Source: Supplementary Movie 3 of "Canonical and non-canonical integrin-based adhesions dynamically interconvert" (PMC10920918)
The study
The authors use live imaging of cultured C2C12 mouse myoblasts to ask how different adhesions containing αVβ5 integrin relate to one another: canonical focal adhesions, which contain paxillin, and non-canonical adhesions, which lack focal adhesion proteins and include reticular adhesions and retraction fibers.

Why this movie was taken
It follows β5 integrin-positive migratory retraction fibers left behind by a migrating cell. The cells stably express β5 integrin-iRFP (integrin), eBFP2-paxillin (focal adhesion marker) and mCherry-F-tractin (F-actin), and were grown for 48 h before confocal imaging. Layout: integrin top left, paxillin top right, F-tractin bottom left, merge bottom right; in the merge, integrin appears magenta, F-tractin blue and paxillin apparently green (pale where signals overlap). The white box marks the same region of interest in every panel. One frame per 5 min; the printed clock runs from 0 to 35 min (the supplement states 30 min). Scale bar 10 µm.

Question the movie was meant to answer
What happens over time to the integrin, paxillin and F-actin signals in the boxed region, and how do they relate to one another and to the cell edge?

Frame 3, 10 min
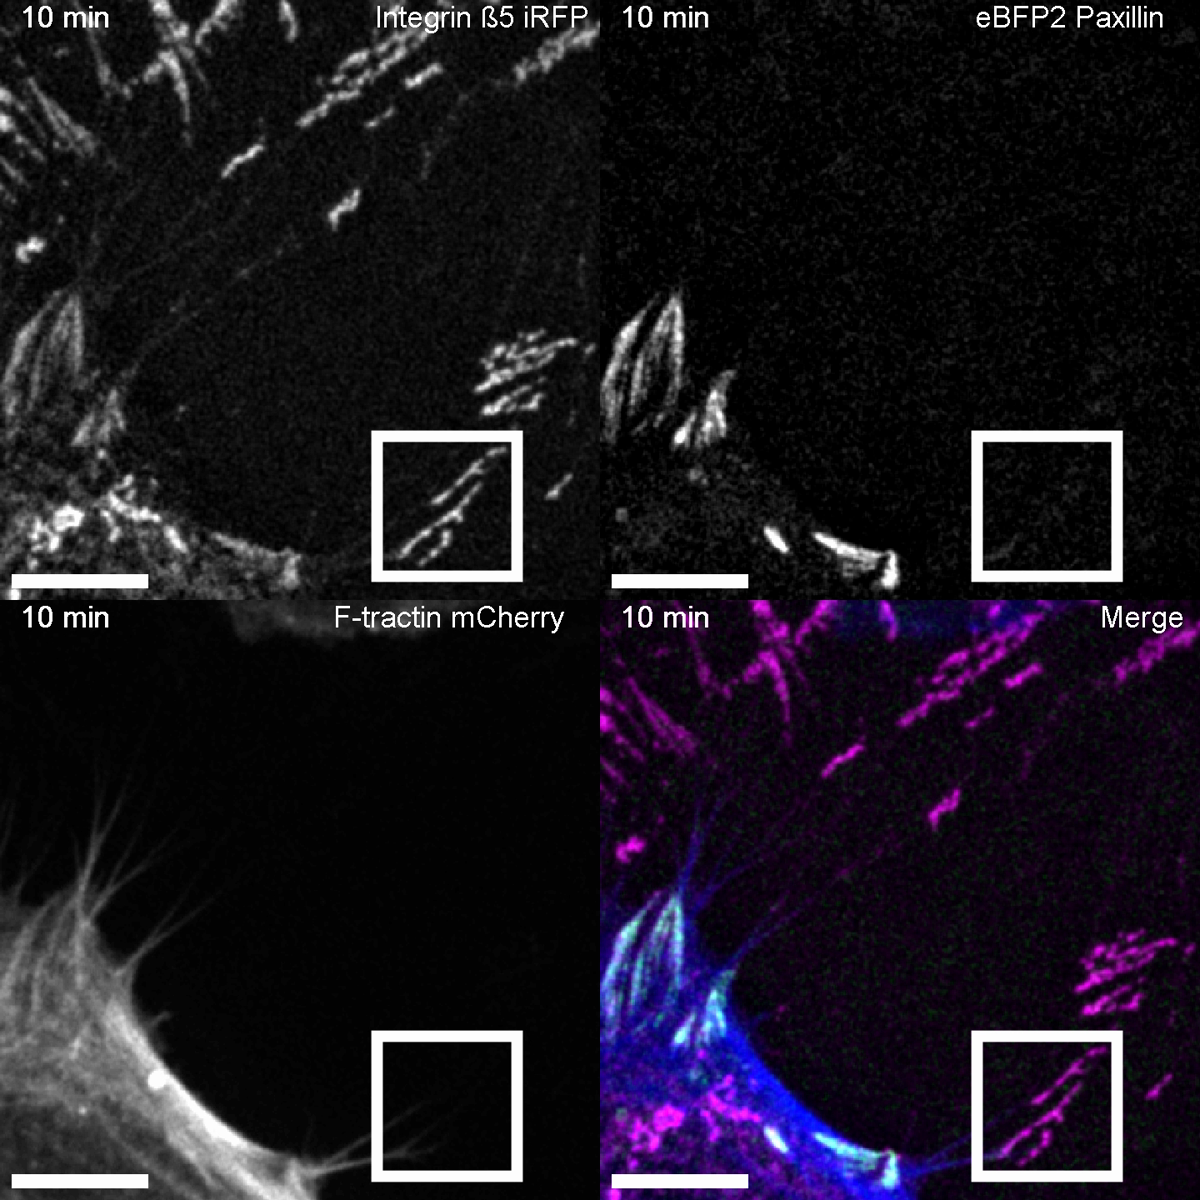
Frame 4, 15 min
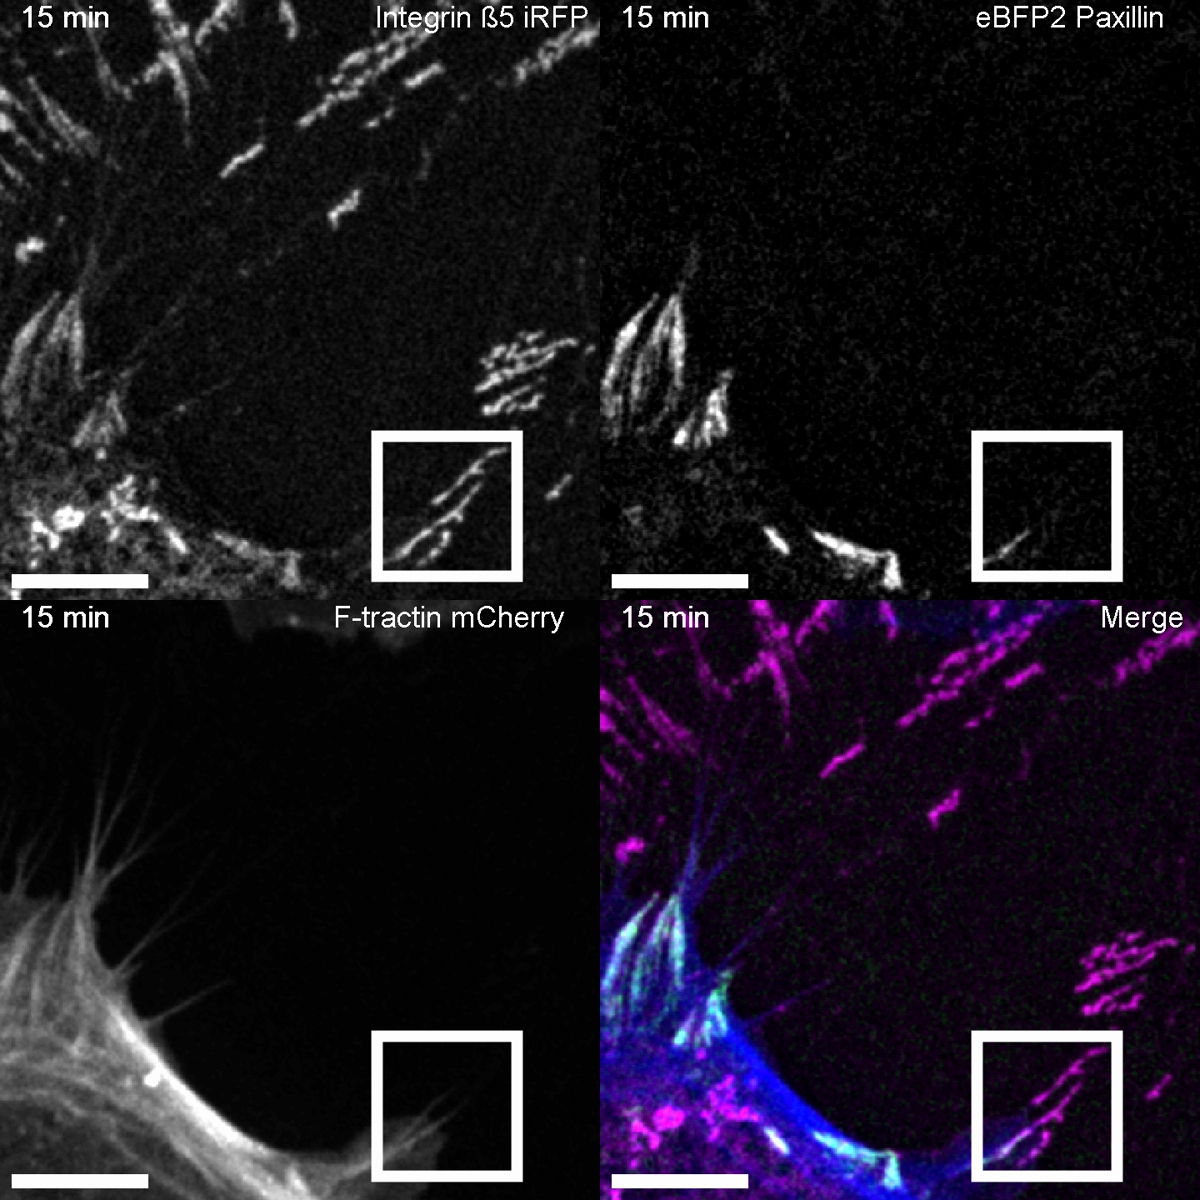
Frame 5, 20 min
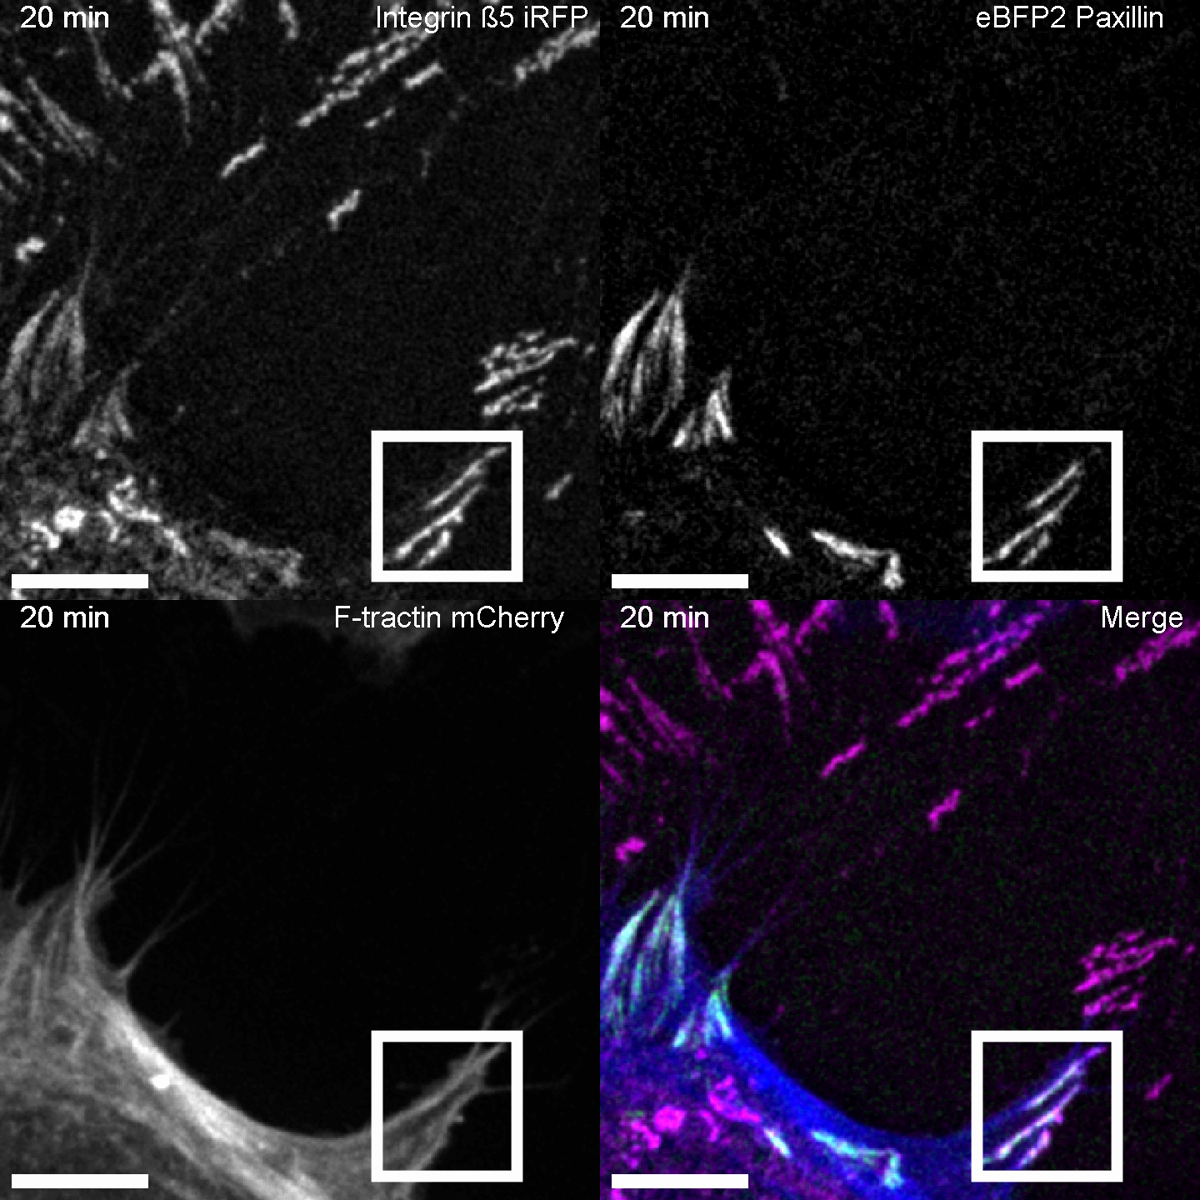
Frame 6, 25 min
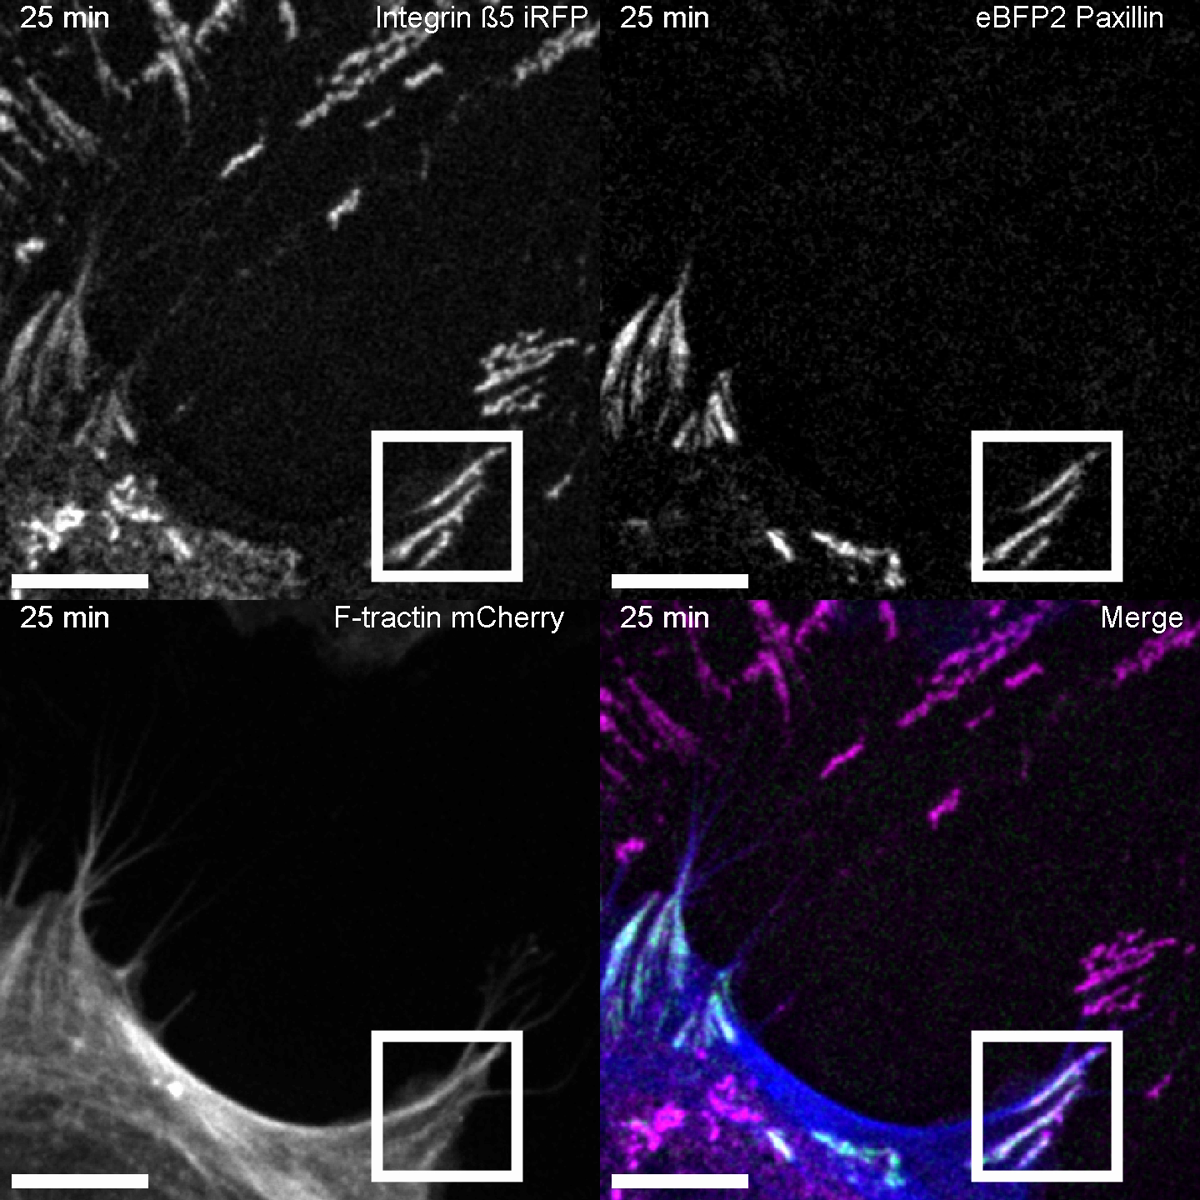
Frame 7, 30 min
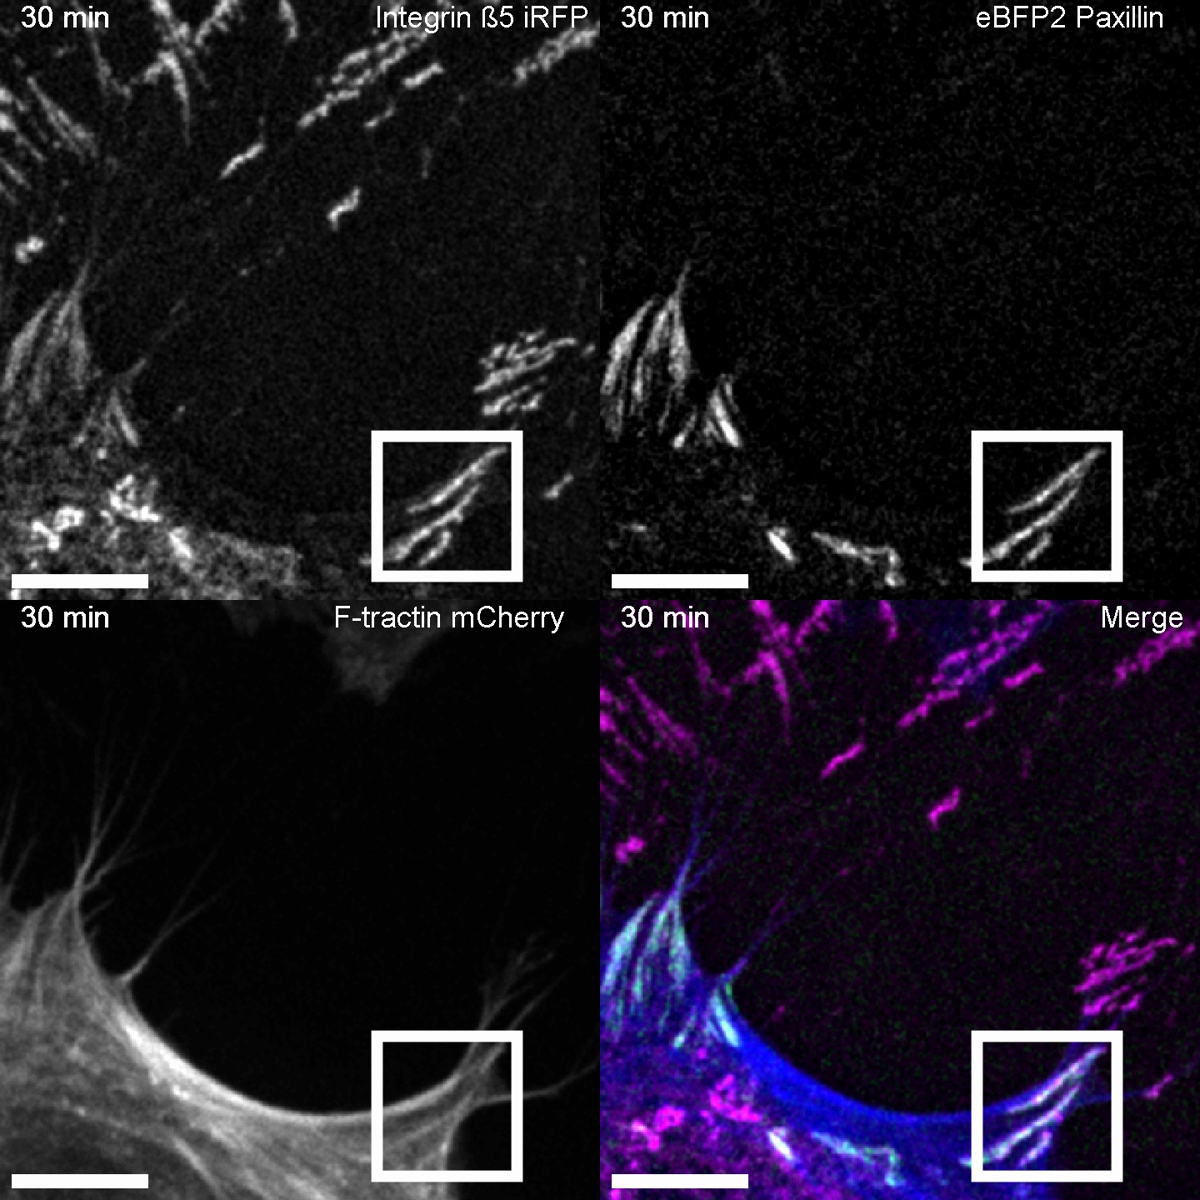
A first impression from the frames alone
Deposited, paxillin-free β5 integrin becomes focal adhesion-like in place when the cell returns. Seen: the boxed integrin lines keep their positions throughout. Paxillin is undetectable at 0 and 5 min, barely visible at 10, distinct at 15 and on most lines at 20 min, then persists to 35 min as F-tractin strands, a sheet and a cable arrive. Known: focal adhesions are usually described as assembling from nascent clusters behind a protruding edge. Inference: this cell skips that clustering step and loads focal adhesion proteins onto integrin already arranged on the substrate, so a retraction fiber would be a reusable adhesion scaffold rather than waste. Paxillin alone does not prove a complete, force-bearing focal adhesion.

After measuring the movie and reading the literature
Returning cell builds adhesions on its old tracks
In one movie, a muscle precursor cell spreading back over the thin adhesive tracks of its own trailing edge loads the adhesion protein paxillin onto integrin lines that were already there, which is what the source paper itself reports and plots.

What cannot be tested comes first. Nothing here follows individual integrin molecules, other focal adhesion proteins or force, so reuse of the same molecules and a complete focal adhesion remain inference. The movie is one cell and one event.

Within that limit, the first reader saw correctly. The β5 integrin lines hold their place (drift at most 0.1 px) while paxillin loads onto them: 1 of 7 boxed segments at 15 min, 6 at 20 min, 7 from 25 min. Mean paxillin on the original integrin mask rises from about 10 to 115 at 20 min and then about 125; the weaker 10 and 15 min signals exceed blank field (z = 12 and 26). Loading runs outward from the cell. At 20 min 94% of paxillin area lies within 3 px of the original integrin. Outside the box, 14 of 16 integrin segments stay paxillin-negative.

Several measurements qualify the account. Thin F-tractin strands already reach the box at 0 min, so the lines are not cleanly outside the cell. No segment shows paxillin without F-actin, but 2 of 11 actin-covered segments still lack paxillin at 35 min, so actin overhead is not enough at this resolution. The integrin brightens and extends as the cell arrives, at every threshold tried. Paxillin declines late on three segments. A small shift of the mask correlates as well as no shift, so exact superposition is not proved.

Movie 4 repeats the event once, at mitotic adhesions. Movie 2 shows the reverse. Movie 1 has no paxillin.

The best explanation is recruitment of paxillin to a pre-existing integrin scaffold in a fiber still joined to the cell, about 0.9 likely. Full replacement by new integrin is less likely because the fine pattern persists and β5 turnover is low by FRAP, though not measured in retraction fibers. A mixture of old and new integrin is open.

None of this is new. Fig. 6b is this cell and Fig. 6c plots 15 adhesions from three experiments, including the integrin rise. The text says the fiber is still connected and that reuse avoids clustering integrin anew. Supplementary Fig. 11 repeats it with endogenous β5, and reviewers pressed the connected-versus-detached point. The nearest other papers opened concern filopodia adhesions and β5 distribution. The reader's observation holds; its inference restates the authors' conclusion.

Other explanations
1. Newly delivered integrin replaces or overlays the old and carries the paxillin. For: intensity and area rise with paxillin, and Fig. 6c integrin rises from about 73 to 100%. Against: the fine branched shape persists and FRAP turnover is low. As sole cause 0.07; as a contribution beside the old scaffold, likely; not separable here.
2. A separate adhesion beside or above the lines. For: best-fit offsets of about 2 px (0.15 µm), and a shift-null maximum that exceeds the unshifted correlation in frames 5 and 6 (0.858 against 0.852; 0.826 against 0.813). Against: the offset is below expected confocal resolution and paxillin traces each line. 0.03; height is untested.
3. Bleed-through, drift or display scaling. For: small on-mask excess at 0 min (z = 4). Against: 14 of 16 equally imaged outside segments stay negative, drift at most 0.1 px. Below 0.01 for the 20 min signal.
4. Reuse of fully detached integrin. Against: F-tractin strands reach the box at 0 min; the text says still connected. For: not every segment has a visible strand at 0 min. 0.05.

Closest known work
PMC10920918 (source, opened): same cell, claim and scaffold interpretation, plotted. Nothing of substance is left as new.
PMC4167701 (passages opened): β3 integrin adhesions on filopodia shafts elongate when overrun by a lamellipodium; cites earlier work in which paxillin recruitment coincides with lamellipodium advance. Same: an existing adhesion line matures when covered. Differs: β3, leading-edge filopodia, not paxillin-free retraction fibers.
PMC9234671 (Zuidema 2022, passages opened): tension, microtubules and MARK2 shift β5 between clathrin lattices and focal adhesions. Same: β5 in either adhesion type. Differs: in the passages read, shifts in distribution, not paxillin loading on a retraction fiber.
PMC10225744 (abstract only): reticular adhesions assemble at flat clathrin lattices.
PMC7614879 (abstract only): retraction fibers as memory of interphase shape.

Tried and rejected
Drift, saturation and bleed-through as full explanations. Shift-null correlation: not decisive, since small shifts score as well in frames 5-6; replaced by the mask on blank field. 'F-actin cover is enough for paxillin': rejected in this simple form, 2 of 11 covered segments negative at 35 min. My earlier wording that uncovered lines alone stay negative is narrowed accordingly. Searches found no independent earlier report of the retraction-fiber case, within openly licensed abstracts only.

